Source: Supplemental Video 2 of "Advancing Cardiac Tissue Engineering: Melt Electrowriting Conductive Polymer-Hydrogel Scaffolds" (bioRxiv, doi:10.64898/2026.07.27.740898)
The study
The authors print 20-layer microfibre scaffolds of polycaprolactone (PCL) with rhombus-shaped pores, make them electrically conductive by coating them with gold or polypyrrole (PPy), and test how cardiomyocytes derived from human induced pluripotent stem cells (line WTC11) behave in them.

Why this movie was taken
It is part of the functional comparison of constructs on uncoated, gold-coated and PPy-coated scaffolds. It shows a PPy-coated rhomboidal PCL scaffold seeded with cardiomyocytes (about 2 million per construct) in a fibrin hydrogel. No stain or fluorescent marker is mentioned; the view appears to be transmitted light (bright field), in a single panel. The scaffold design chosen for cell work has rhombus diagonals of 0.5 and 1 mm. Constructs were cultured for 2 weeks; the day filmed, which of three PPy coating conditions was used, the frame interval and the scale bar are not given. About half of the 907 frames are repeats.

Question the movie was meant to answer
Is there spontaneous contractile activity in this construct and, if so, where, how often, how strong, and does the scaffold move with it?

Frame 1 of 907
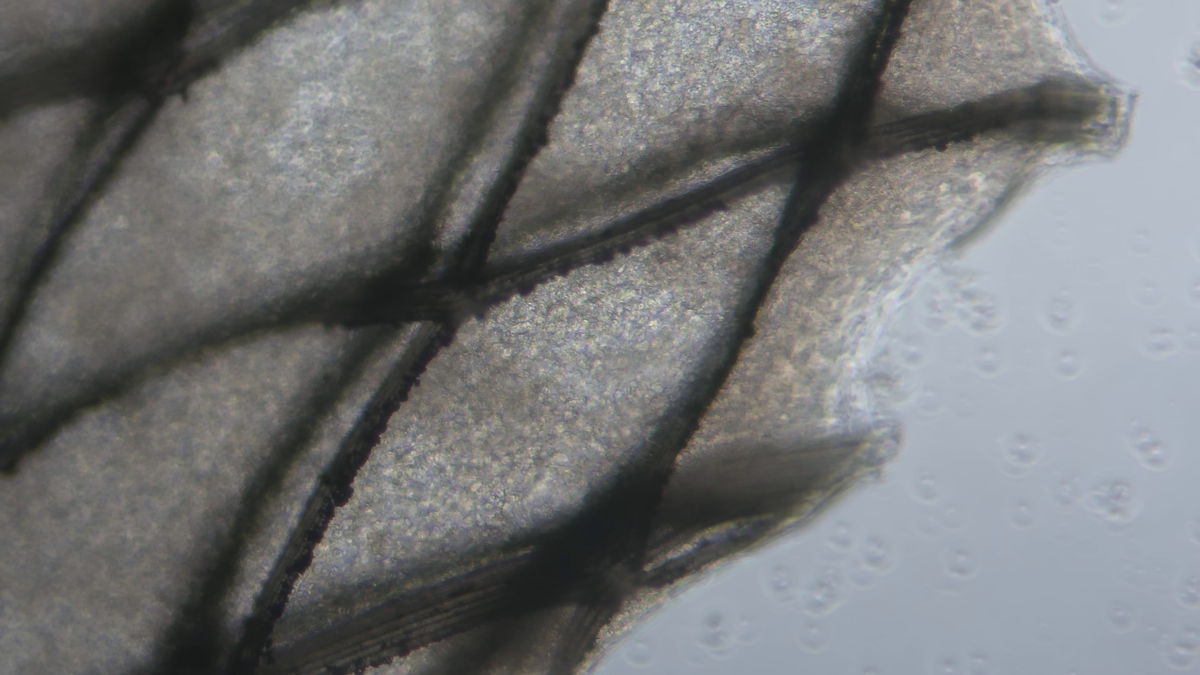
This construct is a small piece of engineered heart muscle: human iPSC-derived cardiomyocytes packed in fibrin, held by a 20-layer PCL lattice coated with polypyrrole. In such cells generally, spontaneous depolarization opens L-type calcium channels, the calcium entering triggers further release from the sarcoplasmic reticulum, and sarcomeres shorten until calcium is pumped away. Gap junctions can pass excitation between neighbours, so a connected tissue beats together, while isolated clusters beat on their own. Fibrin and cell adhesions carry the force to the fibres, which should bend only if the tissue's pull overcomes their stiffness. The movie tests whether this tissue beats, how widely, and whether the lattice follows; the coating's conductivity might help link pores electrically, but beating alone cannot prove that.

At the start, tissue fills the rhombic pores as a dense, granular, nearly continuous mass reaching the fibre walls, so a mechanical path to the scaffold looks plausible. The fibres are opaque with rough edges, probably the polypyrrole coating. At the construct's margin the tissue curves inward between protruding fibre ends, as expected if cells have compacted the gel against these anchors, although casting could leave the same shape. Rounded cells or debris lie outside in the medium. One still frame cannot reveal whether the muscle is relaxed, contracting or quiescent.

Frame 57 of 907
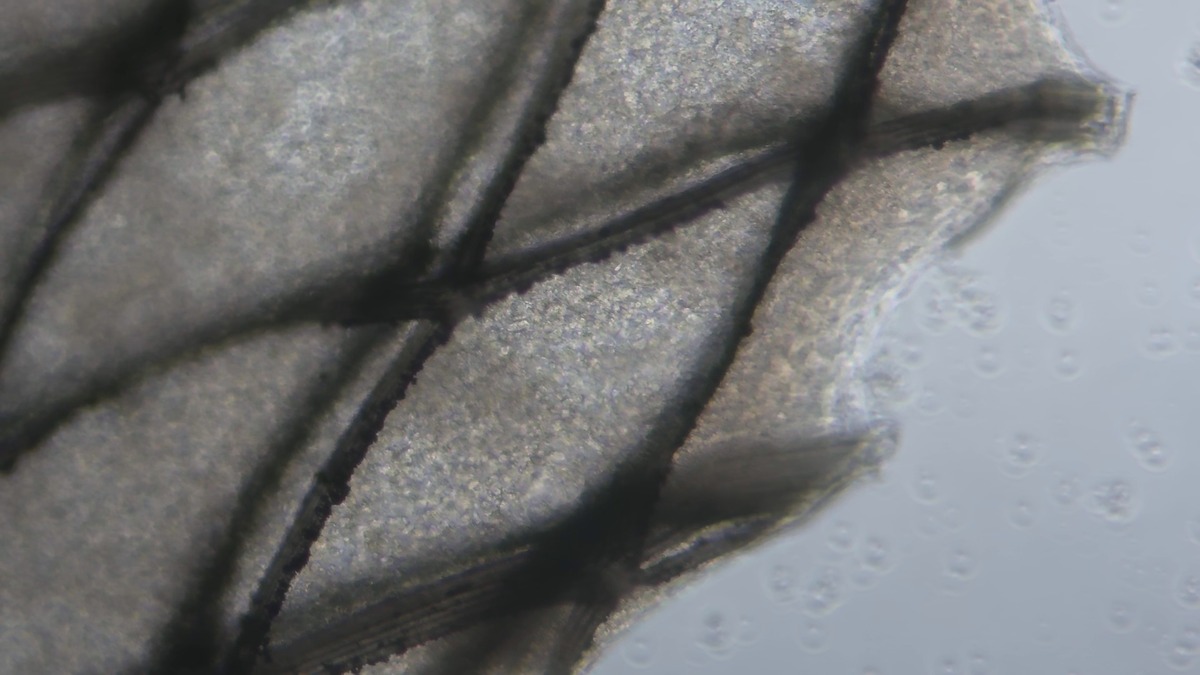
The muscle has begun a contraction by the end of this interval. Tissue and lattice lie still at first, drift slightly toward the medium from about frame 25 to 43, then sweep quickly into the construct and are still moving at the latest frame. Loose cells in the medium stay put, so this is not a stage shift. The central pore's tissue and both its walls travel together, while the protruding fibre ends follow about two-thirds as far, so the interior leads and the margin trails.

Shortening cardiomyocytes would explain this, pulling through fibrin and adhesions on the lattice, as the earlier contact between cells and walls made plausible. The field also shrinks very slightly, by about 0.15%, along a line roughly perpendicular to the free edge, as expected if inward is the shortening direction. The excursion is below 1% of the pore's width, probably because stiff 20-layer walls resist local squeezing or because the pull comes from deeper muscle. The small outward drift beforehand could be other muscle tugging first. The peak and the return are not yet seen, so rate and origin cannot be read.

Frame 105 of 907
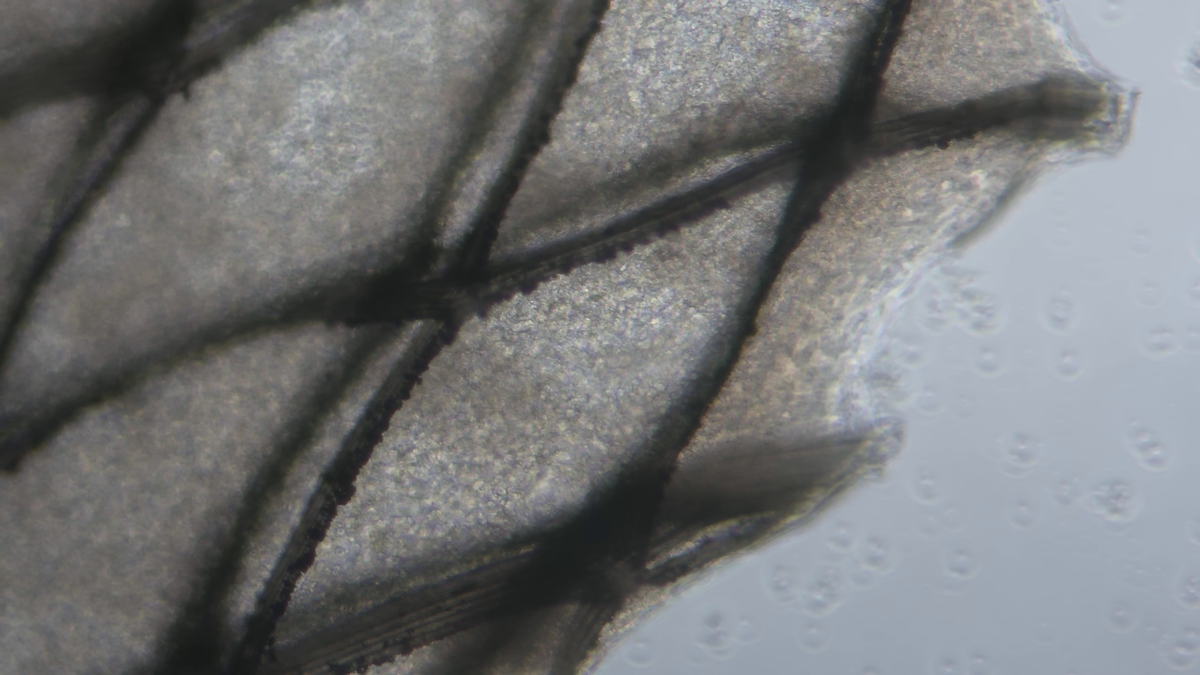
The muscle completes its contraction and then releases it. Tissue and lattice reach their innermost position near frame 67, an excursion of about 1% of the central pore's width, then move back toward the medium through the rest of the interval and end slightly beyond their starting line. They do not retrace their path, because the construct has meanwhile slid along its free edge and stays displaced that way. Loose cells stay fixed, so the construct itself moved. Texture in the pore is softer than at the start, which suggests some movement in depth too.

The inward stroke was quick and the return slower, as in a twitch: calcium is pumped back into the sarcoplasmic reticulum and out of the cell, crossbridges detach, and elastic fibres and fibrin restore length. The slight compression of the field fades as the tissue moves out, which supports inward as contracted.

The central pore's walls keep their separation, and the fibre ends cover somewhat less distance than the interior. The lattice is therefore largely carried along rather than its pores closing one by one. The remaining sideways displacement shows that the cycle is not finished, and muscle beyond the view may still be pulling.

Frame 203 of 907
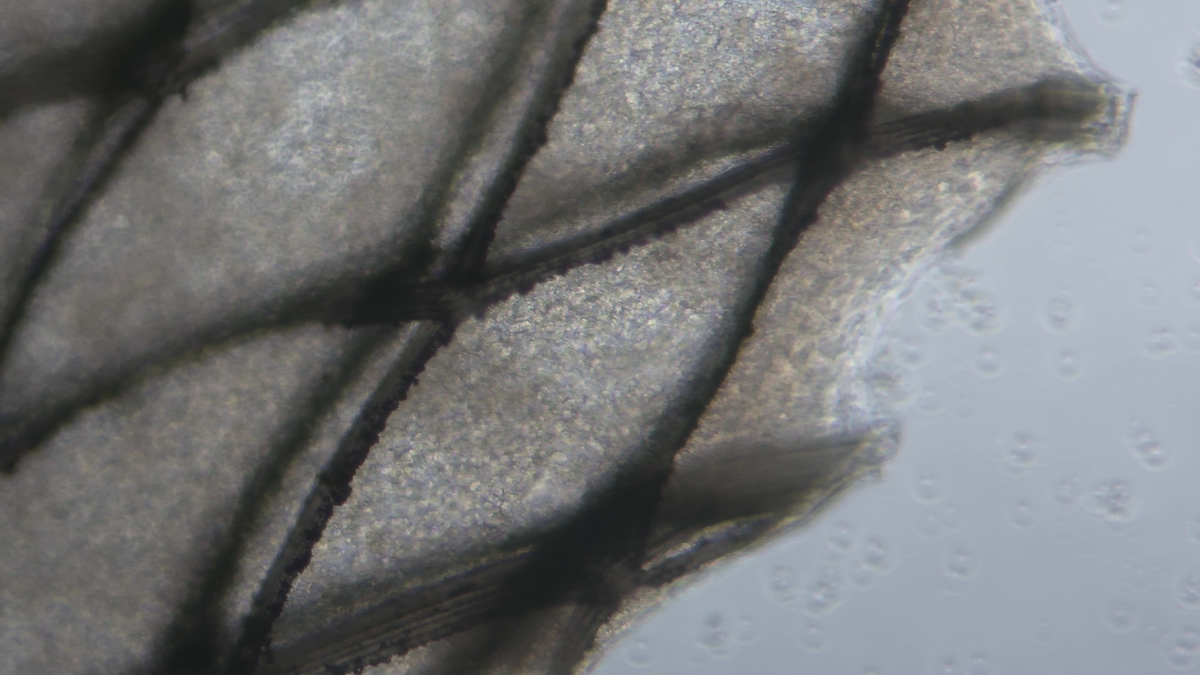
The cardiac tissue finishes its beat, rests, and starts the next one. It first overshoots slightly toward the medium, then near frame 117 snaps back along its free edge to the position it held at the start of the movie. From about frame 130 to 185 cells and lattice are still and the pore texture is at its sharpest, so this intermediate position, neither inward nor outward, is rest. Before the end they drift outward a little and then begin to move inward, repeating the order of the first beat. Loose cells stay put.

A long quiet phase with low calcium and detached crossbridges, ended by a small drift and an inward pull, fits spontaneous beating. It settles rest better than a comparison of two positions could. The second step, the quick snap along the edge, might be the end of a longer contraction elsewhere in the construct, or the lattice slipping free of something it leans on.

The central pore keeps its shape throughout, so the lattice is again carried along. The origin remains unknown.

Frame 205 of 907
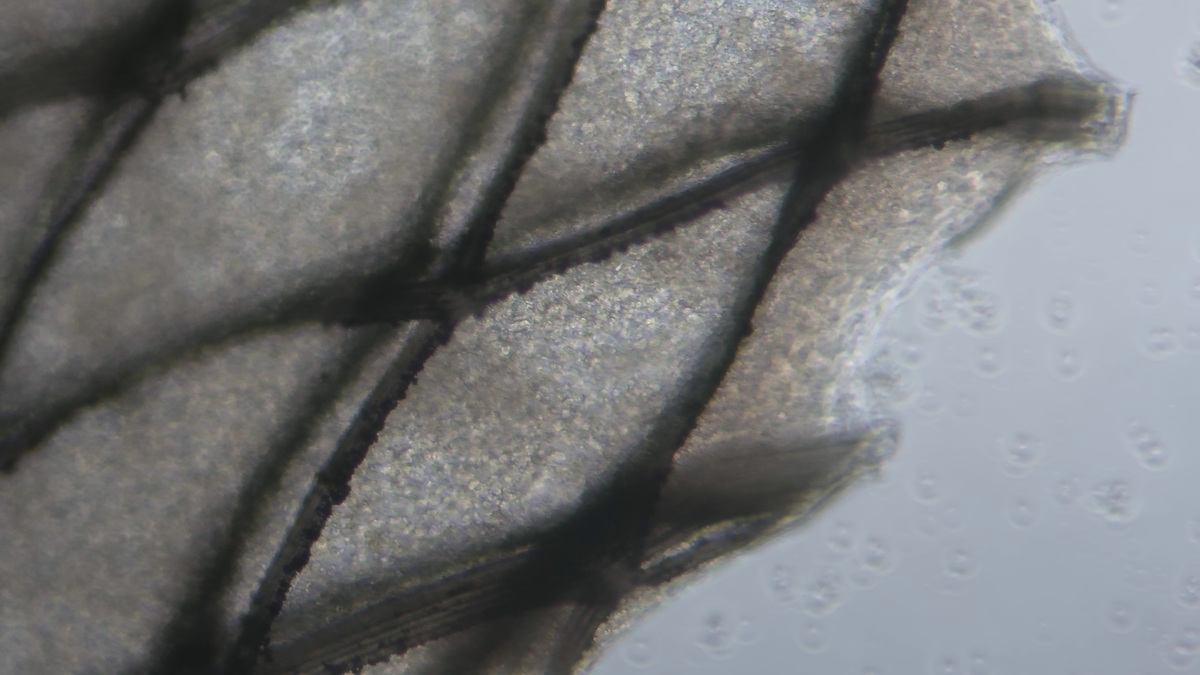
The muscle is in the middle of a fast inward contraction. In only two frames the central pore's tissue, both its walls and the protruding fibre ends move together further into the construct, one of the quickest displacements so far, although it is still a fraction of 1% of the pore's width. Loose cells in the medium do not move. The granular pattern keeps its spacing from the coated walls, so cells and lattice travel as one.

So steep a movement fits the rising phase of a twitch, when released calcium recruits crossbridges across many cardiomyocytes at nearly the same time. The fibre ends and the tissue of the deeper neighbouring pore move less than the central pore, so the pull is not perfectly uniform. The peak has not been reached, and the origin cannot be read from this short step.

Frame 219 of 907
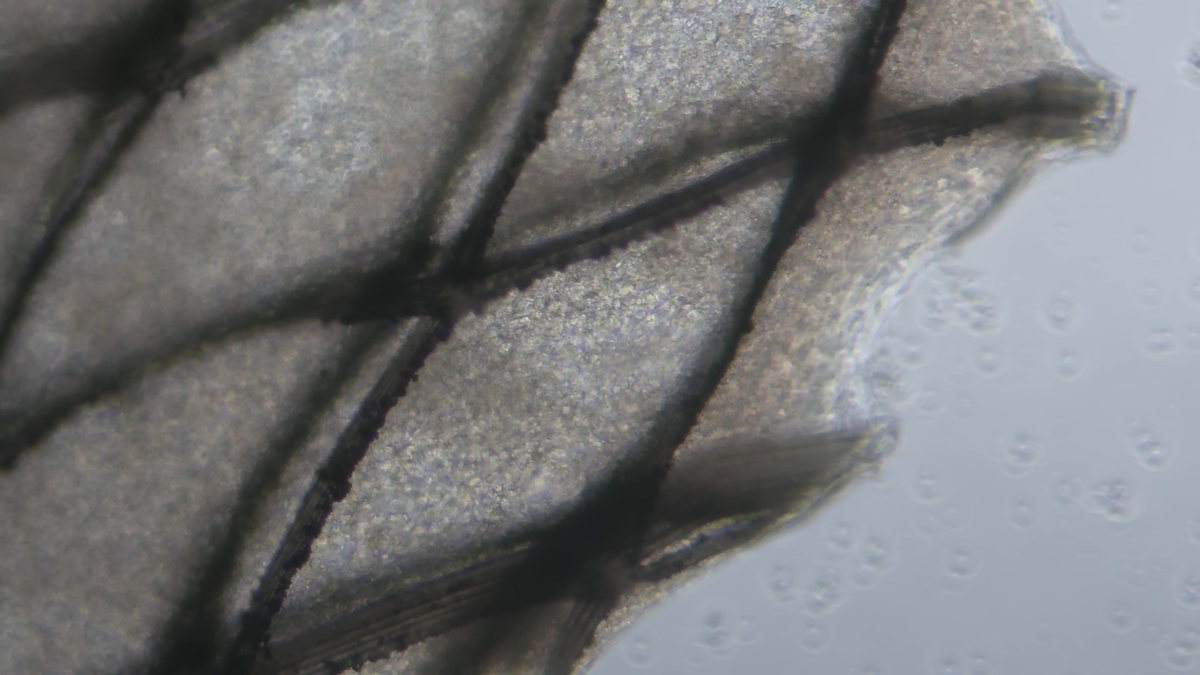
The cardiac tissue completes its inward contraction and reaches its peak. Cells and struts sweep inward until about frame 217, to the same depth as in the first beat, about 1% of the central pore's width. Near the peak the motion turns, and the construct swings along its free edge while still held inward. The fibre ends, slower at first, have almost caught up with the interior. Loose cells stay put. Pore texture has softened and the deeper neighbouring pore has lost most detail, so the tissue has also tilted or moved in depth.

The repeat of size and path is what a spontaneous twitch should give: calcium-activated sarcomeres shorten to a similar extent each time against the same elastic lattice. The field is again compressed by only about 0.16%, mostly perpendicular to the free edge, and the central pore's walls keep their separation within about 0.1%.

The tissue therefore pulls the lattice along much more than it deforms it. The driving muscle could lie in the pores or deeper in the construct.

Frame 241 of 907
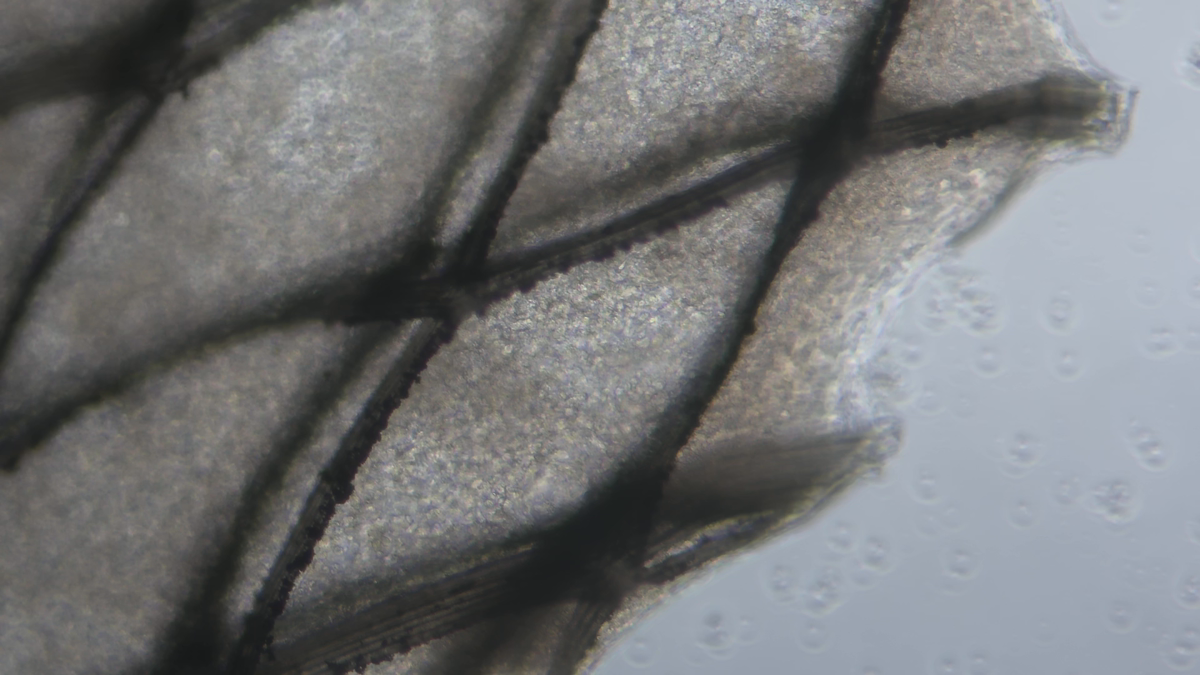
The cardiac tissue is relaxing from the peak it has just passed. Cells, struts and both protruding fibre ends move back toward the medium throughout the interval, covering about three-quarters of the inward excursion. The construct stays displaced along its free edge, as it did after the first beat. Loose cells stay put, and the pore texture remains softer than at rest, so the tissue is still tilted or shifted in depth.

Smooth recovery that starts right after the peak fits falling calcium, detaching crossbridges and elastic recoil of fibrin and lattice. The slight compression of the field eases at the same time, which again supports inward as the contracted state.

The sideways displacement does not recover with the inward one. Perhaps muscle elsewhere, pulling along the edge, stays active longer, or the construct settles through friction and tilt. The central pore keeps its shape, so the driver cannot be placed.

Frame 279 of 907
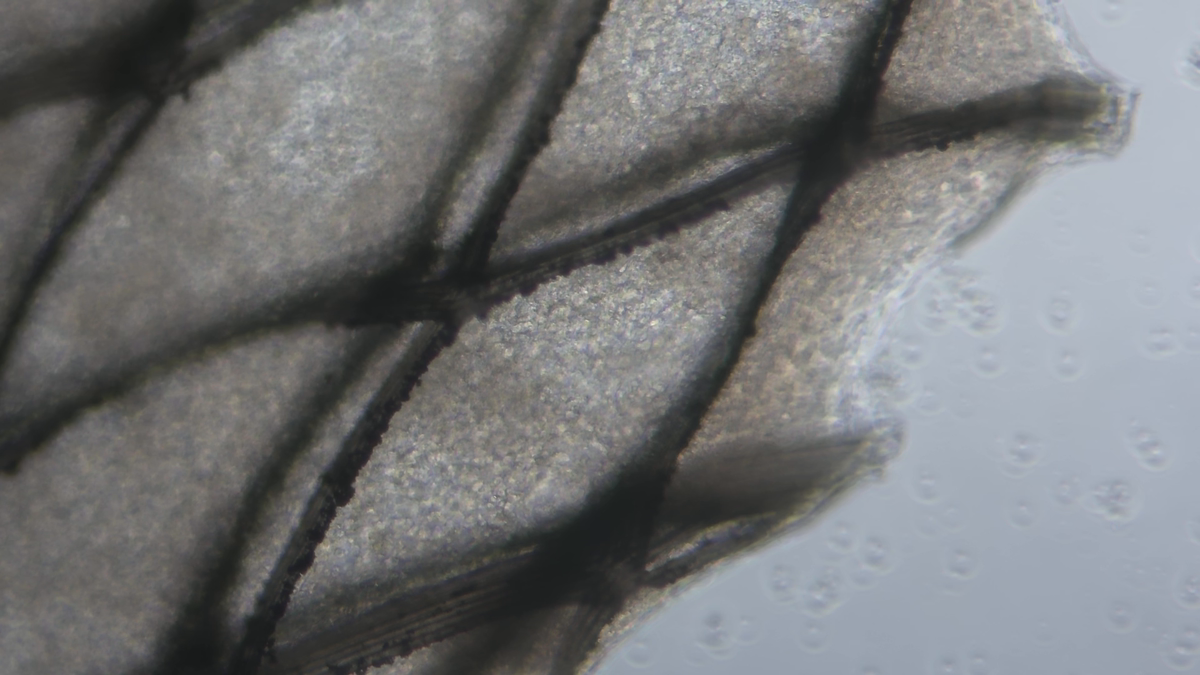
The cardiac tissue completes its slow recovery and has begun the final step back to rest. Cells and struts continue toward the medium, slowing near mid-interval, and then overshoot the rest position a little around frame 275. Through most of this time they remain displaced along the free edge. In the last few frames they start the quick return along the edge, as they did in the first beat, and pore texture softens again during the step. Loose cells stay put.

A slowing approach fits a viscoelastic gel and lattice recoiling as the last crossbridges detach. The overshoot and the sudden sideways step are less easily explained by one relaxing muscle. A second contracting region, letting go later, would produce them, and so might the construct slipping back on the dish floor.

The same two-part sequence has now appeared twice, which makes it a property of this construct rather than an accident. The central pore barely changes shape, so the pull probably acts on the lattice as a whole.

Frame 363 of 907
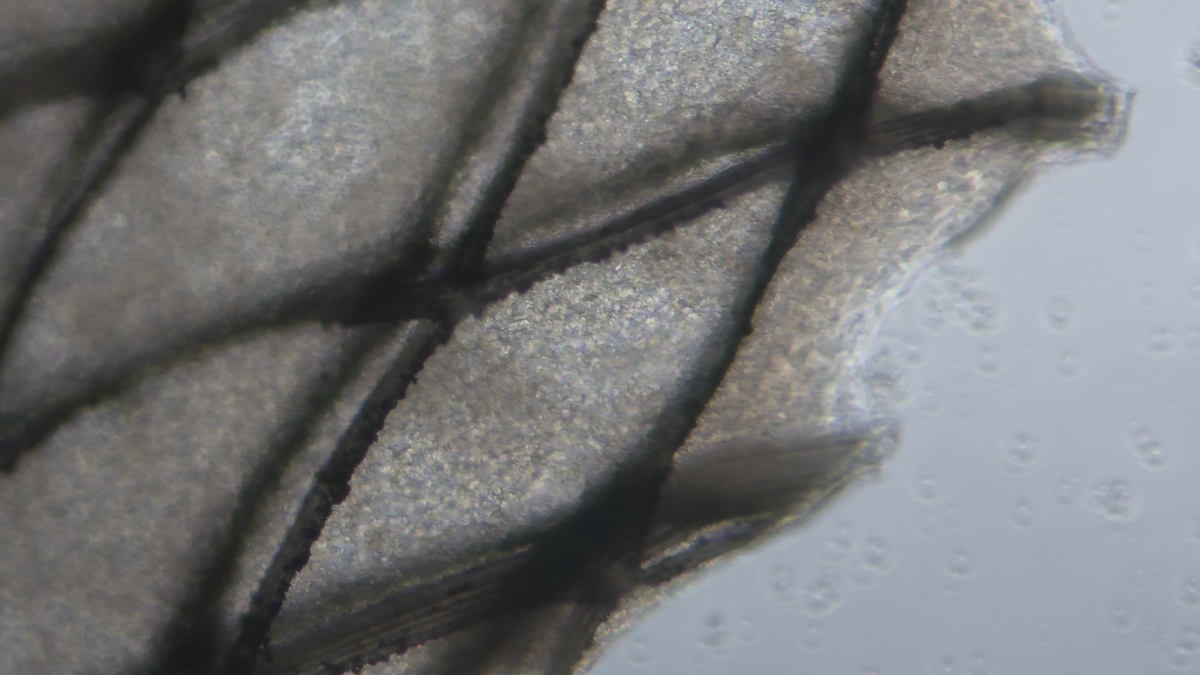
The cardiac tissue returns to rest, stays there, and then begins its third contraction. The quick step along the free edge is over by about frame 295, and from then until about 340 cells and lattice are almost still with sharp pore texture. A slight outward drift follows, and by the latest frame the central pore and both its walls are well into a fast inward stroke. The protruding fibre ends follow about two-thirds as far at this moment, and the loose cells stay put.

This stroke comes about 158 frames after the second, which itself came about 151 after the first, so the activity is rhythmic. Regular recurrence fits a pacemaking group of cardiomyocytes that slowly depolarizes, fires, and triggers calcium-driven shortening.

The still position between beats is again the intermediate one, confirming it as rest. Neighbouring patches of tissue start moving within about one frame of each other, too close to show where excitation begins, and the central pore barely narrows.

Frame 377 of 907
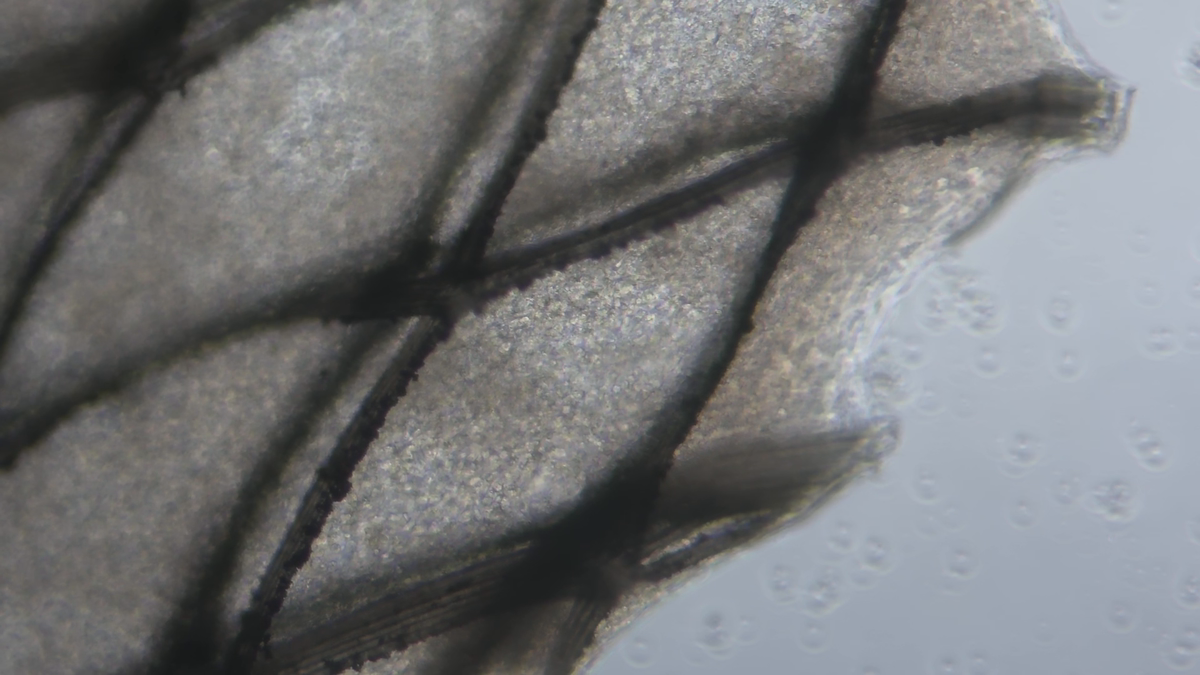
The cardiac tissue completes its third inward contraction. Cells and struts continue inward, reach their innermost position near frame 373, and then swing along the free edge while still held inward. The protruding fibre ends travel with them and end almost as far in. Loose cells stay put.

The depth reached, a little over 1% of the central pore's width, matches the first two beats. This fits sarcomeres shortening to a similar extent each time, limited by the same elastic lattice. The field is again compressed by less than 0.2%, mainly perpendicular to the free edge.

The softened texture of the pores, with almost no change in the distance between walls, shows tissue and lattice tilting or moving in depth together rather than the pore closing. Relaxation has barely begun.

